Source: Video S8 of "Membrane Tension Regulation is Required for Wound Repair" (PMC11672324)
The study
The authors use a two-photon laser to make a small wound in the plasma membrane of single cultured HUVEC (primary human umbilical vein endothelial cells), film the response, and test what membrane trafficking and membrane tension do in repair.

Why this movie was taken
It belongs to a comparison of cells grown on collagen-coated polyacrylamide gels of two stiffnesses, 0.2 kPa (soft) and 20 kPa (stiff). This cell is on the soft gel. One panel, one channel: FM4-64 (magenta), a membrane-impermeable lipophilic dye in the buffer. It weakly labels the outer plasma membrane, including protrusions and ruffles, and brightens if it enters an injured cell and binds internal lipid compartments. The red triangle and circle mark the laser wound region; white arrows in later frames were added by the authors. Confocal imaging, stated interval 1.31 s; the printed clock (min:s) runs from -00:02 to 02:00, with wounding at 0. Scale bar 10 µm.

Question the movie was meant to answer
After a laser wound in a cell on a soft gel, where does the dye signal change, how far does any change extend, and how does it develop over time?

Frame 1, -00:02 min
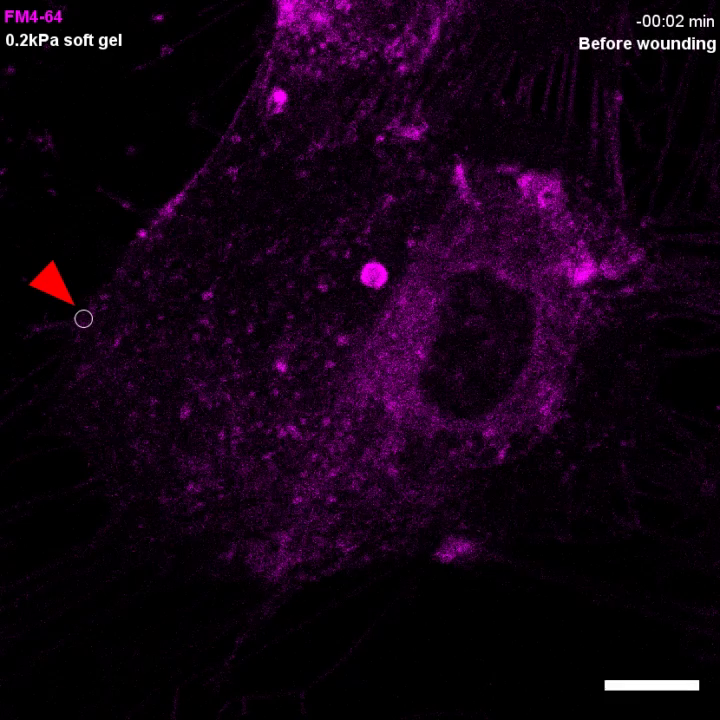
This endothelial cell is spread thin on a soft collagen-coated gel, with its plasma membrane still sealed. The lipid bilayer keeps millimolar external calcium away from a cytosol held near 100 nM, and it also keeps FM4-64 in the outer leaflet, where the dye fluoresces only weakly. A hole would break both barriers. In other cells, the calcium that enters triggers repair through exocytosis, annexin and actin recruitment and membrane remodelling, while low membrane tension generally makes resealing easier. Dye entering the cell can therefore report the breach, and an end to its spread would suggest closure. The soft gel tests whether substrate mechanics alter this response, probably through cell contractility and tension.

Before wounding, FM4-64 outlines the cell's free margin, ruffle-like folds and the thin fibres around it, where membrane is stacked or seen edge-on. The scattered puncta are probably endosomes that took up dye by normal endocytosis, and the round body about 3 µm across beside the nucleus may be a large vacuole or a surface bleb. The haze around the dark, dye-free nucleus could be internalised dye or membrane above and below the focal plane. The target lies at the thin cell edge, roughly 35 µm from the nucleus, and shows no local dye accumulation, so later brightening there can be judged against a low baseline.

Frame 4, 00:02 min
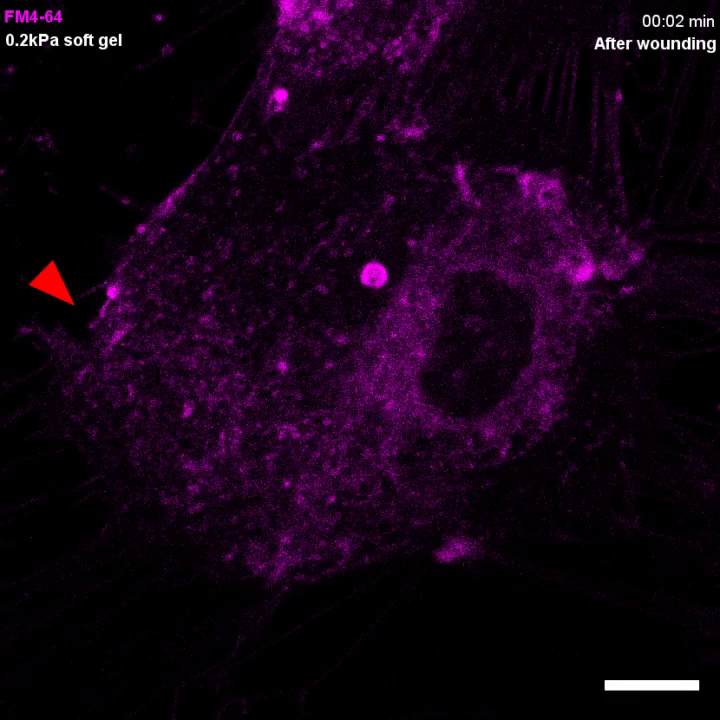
The laser has breached the cell edge, and within about two seconds FM4-64 is already entering the cytoplasm around the hole. The lamella behind the wound brightens in a graded zone: signal rises by roughly 60–80% within about 15 µm of the target, by about 20–25% at 20–25 µm, and hardly at all beyond that. The perinuclear haze, the nucleus and the neighbouring cell do not brighten. A gradient centred on the wound fits dye flowing in and binding ER, vesicles and other inner membranes; a focal shift would not be expected to fall off with distance from the wound, although thickening of the recoiling lamella could add to it.

The margin has recoiled slightly, leaving a dark notch at the target between the cell body and a faintly labelled fringe of membrane. A bright FM4-64 bead sits on the new edge about 4 µm from the target, joined to a thin fibre, with labelled edge segments beside it. These are probably membrane that folded or bunched as cortical tension was released, plus dye reaching nearby inner membranes. A short streak nearby was already faintly present at time zero, so it cannot be credited wholly to the wound.

Calcium has presumably entered with the dye, though this dye cannot show it, and closure cannot yet be judged.

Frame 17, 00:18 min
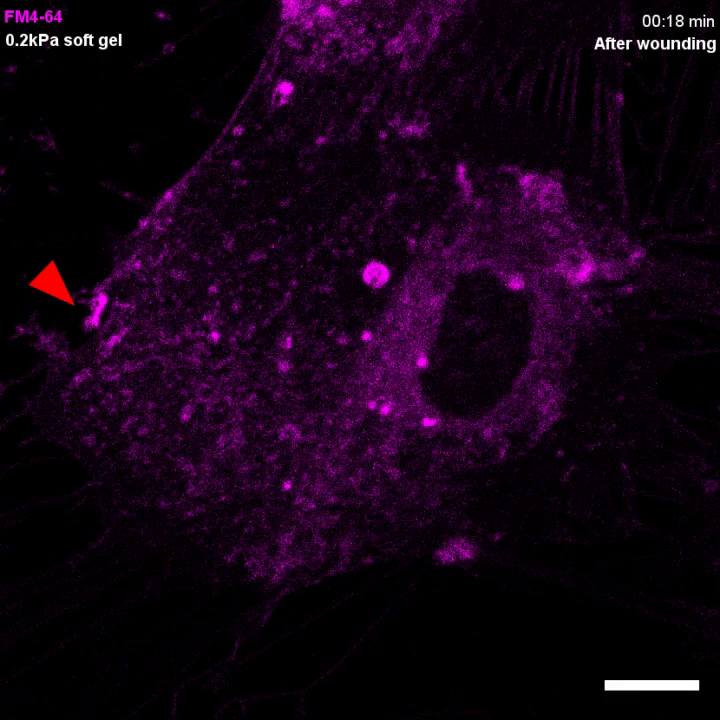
The wounded cell lets in a short burst of dye and then stops its advance, while gathering labelled membrane into a compact patch at the breach. FM4-64 in the lamella keeps rising until about 6–8 s, reaching roughly double its starting level within 12–15 µm of the target, about 1.3-fold near 23 µm and little beyond 25 µm. It then stays level to 18 s. A front that stalls this early suggests that the hole is closing or plugged. In earlier work on these cells, FM4-64 entry ended within 30 s when calcium was present (PMC10161044). Binding to nearby membranes could also limit the spread, so closure is not proven.

The bead on the torn edge lengthens within a couple of seconds, thickens until about 11 s, then changes more slowly, leaving a bright, bent rod about 4 µm long. This is probably bunched plasma membrane and nearby internal membrane; calcium-triggered vesicle fusion could add to it, but the dye cannot separate these sources.

Bright puncta also switch on beside the nucleus, several between about 5 and 7 s and others up to 18 s, while the haze around them hardly changes. The stiff-gel cells of this study also gain bright perinuclear puncta after wounding, so these probably belong to the wound response: compartments that avidly bind the first dye to arrive, or endosomes moving in response to calcium. Entry into focus remains possible.

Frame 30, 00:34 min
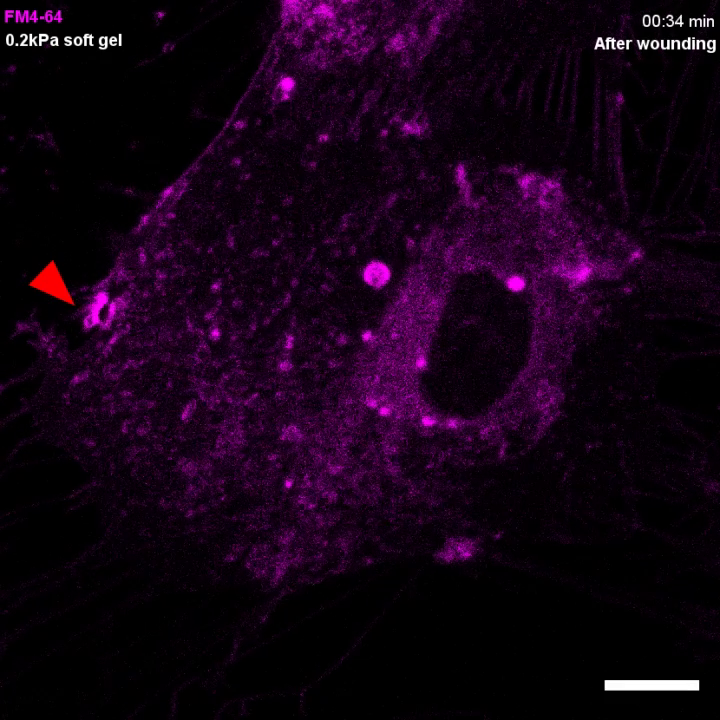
The wounded cell is remodelling the membrane patch at the breach into a loop. A faint arm already lay on the cell-body side of the rod at 18 s. It brightens over the next several seconds and joins the rod at its ends by about 29–31 s, leaving a ring roughly 3–4 µm across with a dark centre. A second, much smaller ring starts to show at its outer end from about 25 s. The plateau I described at 18 s was therefore a pause, not the end of the local response.

The ring could be folded plasma membrane around the hole, or a vacuole formed as internal vesicles fuse or the surface folds inward. FM4-64 is dim in water, so the dark centre could be cytosol or trapped medium.

The lamellar dye front does not advance further, and after about 25 s the lamella within 15 µm of the wound begins to fade. The local growth is therefore more likely to come from rearranged or delivered labelled membrane than from a strong continuing inflow, although a small leak taken up on the spot would look the same. The puncta at the nuclear border persist, and one on the far side grows into a body about 2 µm wide, so labelled membrane or dye still reaches a few distant compartments.

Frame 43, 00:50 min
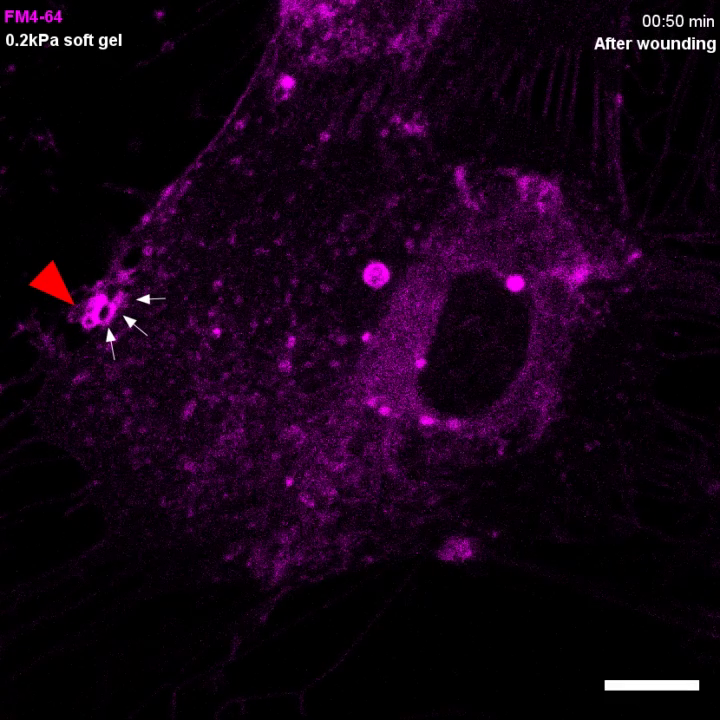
The wounded cell is adding membrane around the breach while the dye in the lamella fades. The loop persists and its wall thickens, and the small ring at its outer end, about 1–1.5 µm across, becomes sharper. By about 43–45 s a fainter halo of FM4-64 flanks the cell-body side, where the authors' arrows point, and hollow, dark-centred profiles appear along the margin up to roughly 7 µm away.

The small ring fits a vacuole or a closed fold: vesicles may be swelling and fusing in response to calcium, or surface membrane folding inward, as described at wounds in other cells. The largest margin hollow is different. It opens to about 2 µm² and becomes as dark as the medium outside the cell, with no trace of membrane above or below it, so it is more likely a gap between a thin membrane strand and the recoiled edge than a vacuole in the cytoplasm.

The lamella within 15 µm of the wound keeps losing signal, and short streaks near the wound fade too. The neighbouring cell does not fade in step, so bleaching alone is an unlikely cause; labelled membrane probably moves away or is lost by exocytosis. The perinuclear haze hardly changes. With no new front, strong net entry has probably ended, but resealing is still unproven.

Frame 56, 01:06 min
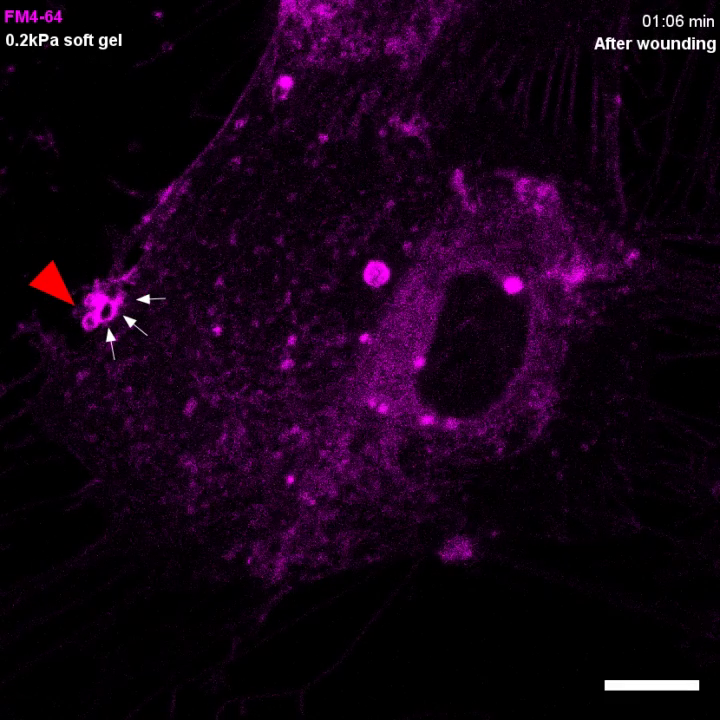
The wounded cell now changes its membrane cluster more slowly. The main FM4-64 loop keeps its dark centre, and the small ring at its outer end becomes rounder and better defined, now roughly 1.5–2 µm across with a wider hollow. Smooth, closed outlines that last this long fit vacuoles or sealed-off folds better than loose, torn membrane, although a cup still open to the medium would look the same in one optical section.

The large hollow along the neighbouring margin persists at about 2–3 µm², still as dark as the outside medium, while the strand that bounds it grows fainter. This strengthens the reading of a gap between the edge and a thin strand of membrane, as the recoiled margin separates from it.

The strongly labelled patch barely widens. The lamella near the wound keeps fading, to about 1.4 times its level before wounding, while the lamella and haze closer to the nucleus gain a little, by some 5–10% over the interval. The total signal in the cell stays nearly level. Labelled membrane is therefore probably being redistributed inward with little net dye entry, which fits resealing, but nearby membranes could still be absorbing a small leak.

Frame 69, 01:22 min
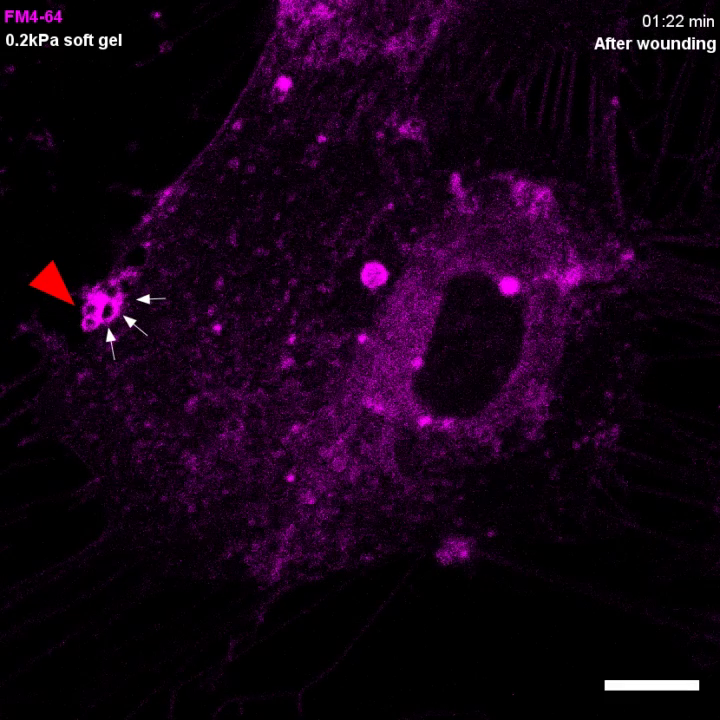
The wounded cell is still remodelling the membrane at the breach, which now looks like a foam of small compartments. The main FM4-64 loop keeps its dark centre, but where one small ring lay on its outer side there are now two dark-centred profiles about 1 µm across, separated by a labelled wall. The second becomes clear from about 01:13. Small hollows also lie at the inner end of the patch, and the larger gap along the neighbouring margin remains.

New vesicles swelling or folding in, or one compartment being divided, could each produce the second profile; so could a hidden one entering focus. The first ring does not shrink as the second appears, which makes simple division less likely. The labelled zone hardly widens and no dye front crosses the lamella, whose signal near the wound continues to decline slightly, so remodelling probably proceeds with little net dye entry.

The nucleus moves roughly 0.3 µm toward the wound side while most puncta in the lamella shift less and not in that direction. This could be weak contraction on the compliant gel, but ordinary nuclear movement is possible.

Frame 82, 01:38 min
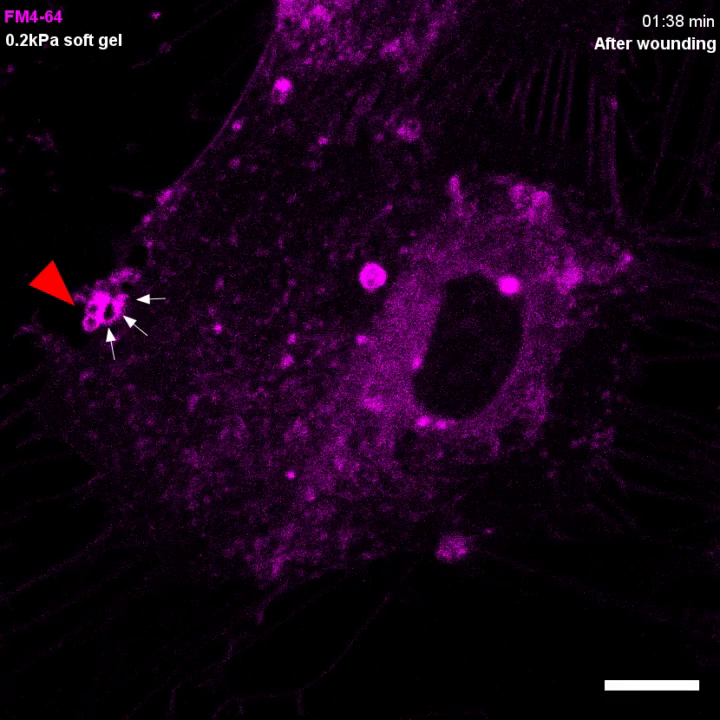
The wounded cell is now holding its cluster of membrane compartments in place, with only small changes in shape. The main FM4-64 loop and the two smaller dark-centred profiles on its outer side persist at nearly the same size. Their lasting for another 16 s argues against brief gaps between moving ruffles and fits vacuoles or stable folds, although one optical section cannot show whether they are sealed off from the medium. The margin beside the patch behaves differently: its dark gap widens from about 2 to more than 3 µm², still as dark as the outside medium, so the thin edge there is still drawing back from its strand.

The labelled patch does not clearly widen, the lamella near the wound stays level at about 1.3 times its starting signal, and the perinuclear haze gains only a few per cent. Net dye entry therefore probably remains low, consistent with a resealed or plugged breach, though a small leak absorbed locally remains possible.

The nucleus almost pauses, moving about 0.1 µm, which weakens the contraction reading at 01:22. The round body beside it shows a clearer dark spot, which fits a vacuole with internal structure but could reflect a slight focal change.

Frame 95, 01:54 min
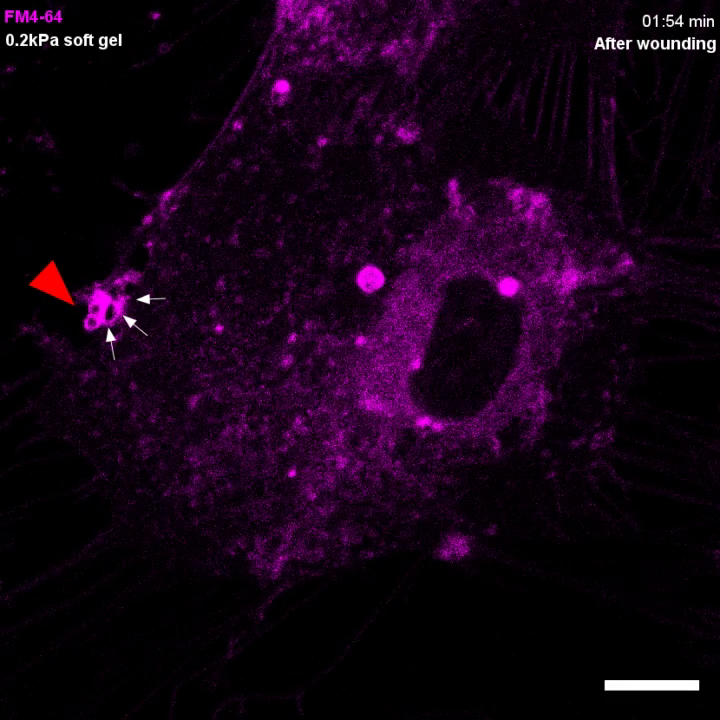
The wounded cell is keeping its membrane cluster at the breach, almost two minutes after injury, and is compacting one part of it. The main FM4-64 loop keeps its dark centre and the small outermost ring persists, while the hollow between them narrows to roughly half its dark area and its labelled walls look thicker. That compartment could be flattening, losing its contents or fusing with a neighbour. A focal change could also narrow it, but the adjacent ring and loop keep their hollows in the same optical section, which favours a change in the compartment itself. A ring-like body far from the wound also looks less hollow, so hollow shape alone does not mark a repair compartment; here, the stronger evidence is that the cluster formed after wounding, at the wound. A faint wisp of membrane extends from the patch toward the target.

No dye front crosses the lamella, the signal near the wound is steady and the nucleus stays dark, so the breach is probably resealed or plugged, although a small leak absorbed locally cannot be excluded. The nucleus moves only about 0.1 µm further toward the wound, and lamellar puncta shift about 0.1–0.2 µm, which is too little to separate contraction from ordinary drift.

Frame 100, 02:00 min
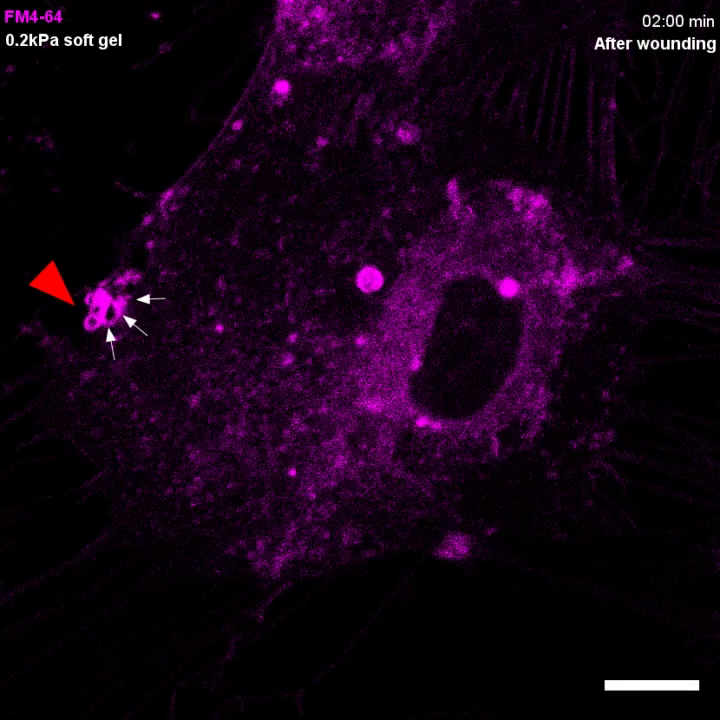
The wounded cell is still reshaping membrane at the breach as the movie ends. Over these last six seconds the main FM4-64 loop keeps its dark centre and the outermost ring remains, while the hollow between them stays narrow, so the compaction I described at 01:54 is not reversed. On the side facing the target a new ring about 1 µm across takes shape from about 01:56, where a faint wisp of membrane lay before. The wisp may have curled or drawn back into a small fold or vacuole, though such a profile could also have moved into focus.

Neither the lamella nor the perinuclear haze changes clearly, and the nucleus stays dark. Over two minutes, dye spread graded through about 20–25 µm of lamella in the first 6–8 s and then stopped; near the wound this signal later faded to about 1.2 times its starting level, while the region near the nucleus gained some 20–30% slowly. Only the patch at the breach, several micrometres wide, kept a strong gain. That fits a breach that resealed or was plugged early, surrounded by vacuole-like compartments or stable folds, although a small, locally absorbed leak remains possible. In two stiff-gel cells filmed the same way the lamellar dye rose further and for longer, but three cells cannot show that stiffness, perhaps through membrane tension, was the cause.

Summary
A sealed plasma membrane keeps calcium out of the endothelial cell and FM4-64 in its outer leaflet. A breach lets both in, and calcium entry, not measured here, is known from other cells to trigger repair by membrane fusion and remodelling. Before wounding (-00:02), the target edge held no dye accumulation. By 00:02 the margin had recoiled slightly, a labelled bead sat on it, and dye was spreading into the lamella in a gradient centred on the wound. This rise reached about twofold within 12–15 µm by 6–8 s, faded out near 25 µm, stayed level, and declined after about 25 s. Meanwhile the bead thickened into a rod about 4 µm long, then paused. From 18 to 31 s, the cell rebuilt it into a dark-centred loop. Smaller rings joined from about 25 s, and the cluster was reshaped but little enlarged after 00:50, with a last small ring forming at 01:56. The rings are probably vacuoles or stable membrane folds; a larger, fully dark hollow along the margin is more likely a gap beside a membrane strand. The early halt of the dye front suggests that the breach was resealed or plugged within seconds to tens of seconds, but a small leak absorbed by local membranes remains possible, so closure is not proven.

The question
The dye signal rises in two ways. A broad, moderate and partly transient rise spreads from the wound through about 20–25 µm of lamella within 6–8 s, then fades near the wound to about 1.2 times its starting level by 02:00. A strong, lasting gain stays in a patch about 6 µm across at the wounded edge, which develops from bead to rod (00:02–00:18), then to a loop with smaller compartments (00:34–00:50), and is mainly reshaped afterwards (01:06–02:00). Membranes near the nucleus gain some 20–30% slowly, probably by redistribution, while total cell signal rises mostly in the first 8 s; puncta at the nuclear border brighten abruptly from about 5 s. The movie answers where, how far and when for this cell, and answers resealing only partly. In the stiff-gel movies, dye in the lamella rose about 2.5–3-fold until about 25 s in the cell labelled resealed, and about 4–5-fold, still spreading at 02:00, in the one labelled non-resealed. This fits slower closure on stiff gels, but one soft and two stiff cells, possibly wounded to different extents, cannot establish it.

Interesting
1. The wound response comes in steps: a burst of dye that stops within about 8 s, a bunched rod, then a loop and rings. Early bunching of torn membrane may be followed by slower vesicle fusion or infolding. I am fairly sure of the sequence, unsure of the mechanism. Fast z-stacks with a calcium reporter and a fluid-phase dye, added before or after wounding, would separate sealed vacuoles from open folds; blocking exocytosis or endocytosis would test their source.

2. Bright puncta switch on beside the nucleus between about 5 and 18 s, while the lamellar dye front stops short of them and the haze around them hardly changes. Both stiff-gel cells also gain such puncta after wounding, so a wound response is more likely than a focus shift alone. They could be compartments that bind dye avidly or endosomes responding to calcium. Volumetric tracking of endosome, lysosome and lipid-droplet markers, with mock-irradiated cells, would decide.

3. The nucleus ends about 0.7–1 µm closer to the wound, with nearly all of the shift after 00:50, while lamellar puncta move about as far in other directions, partly away from the wound. Contraction on the compliant gel could do this, but ordinary drift is equally possible. Longer pre-wound baselines, traction-force beads and myosin inhibition would test this.

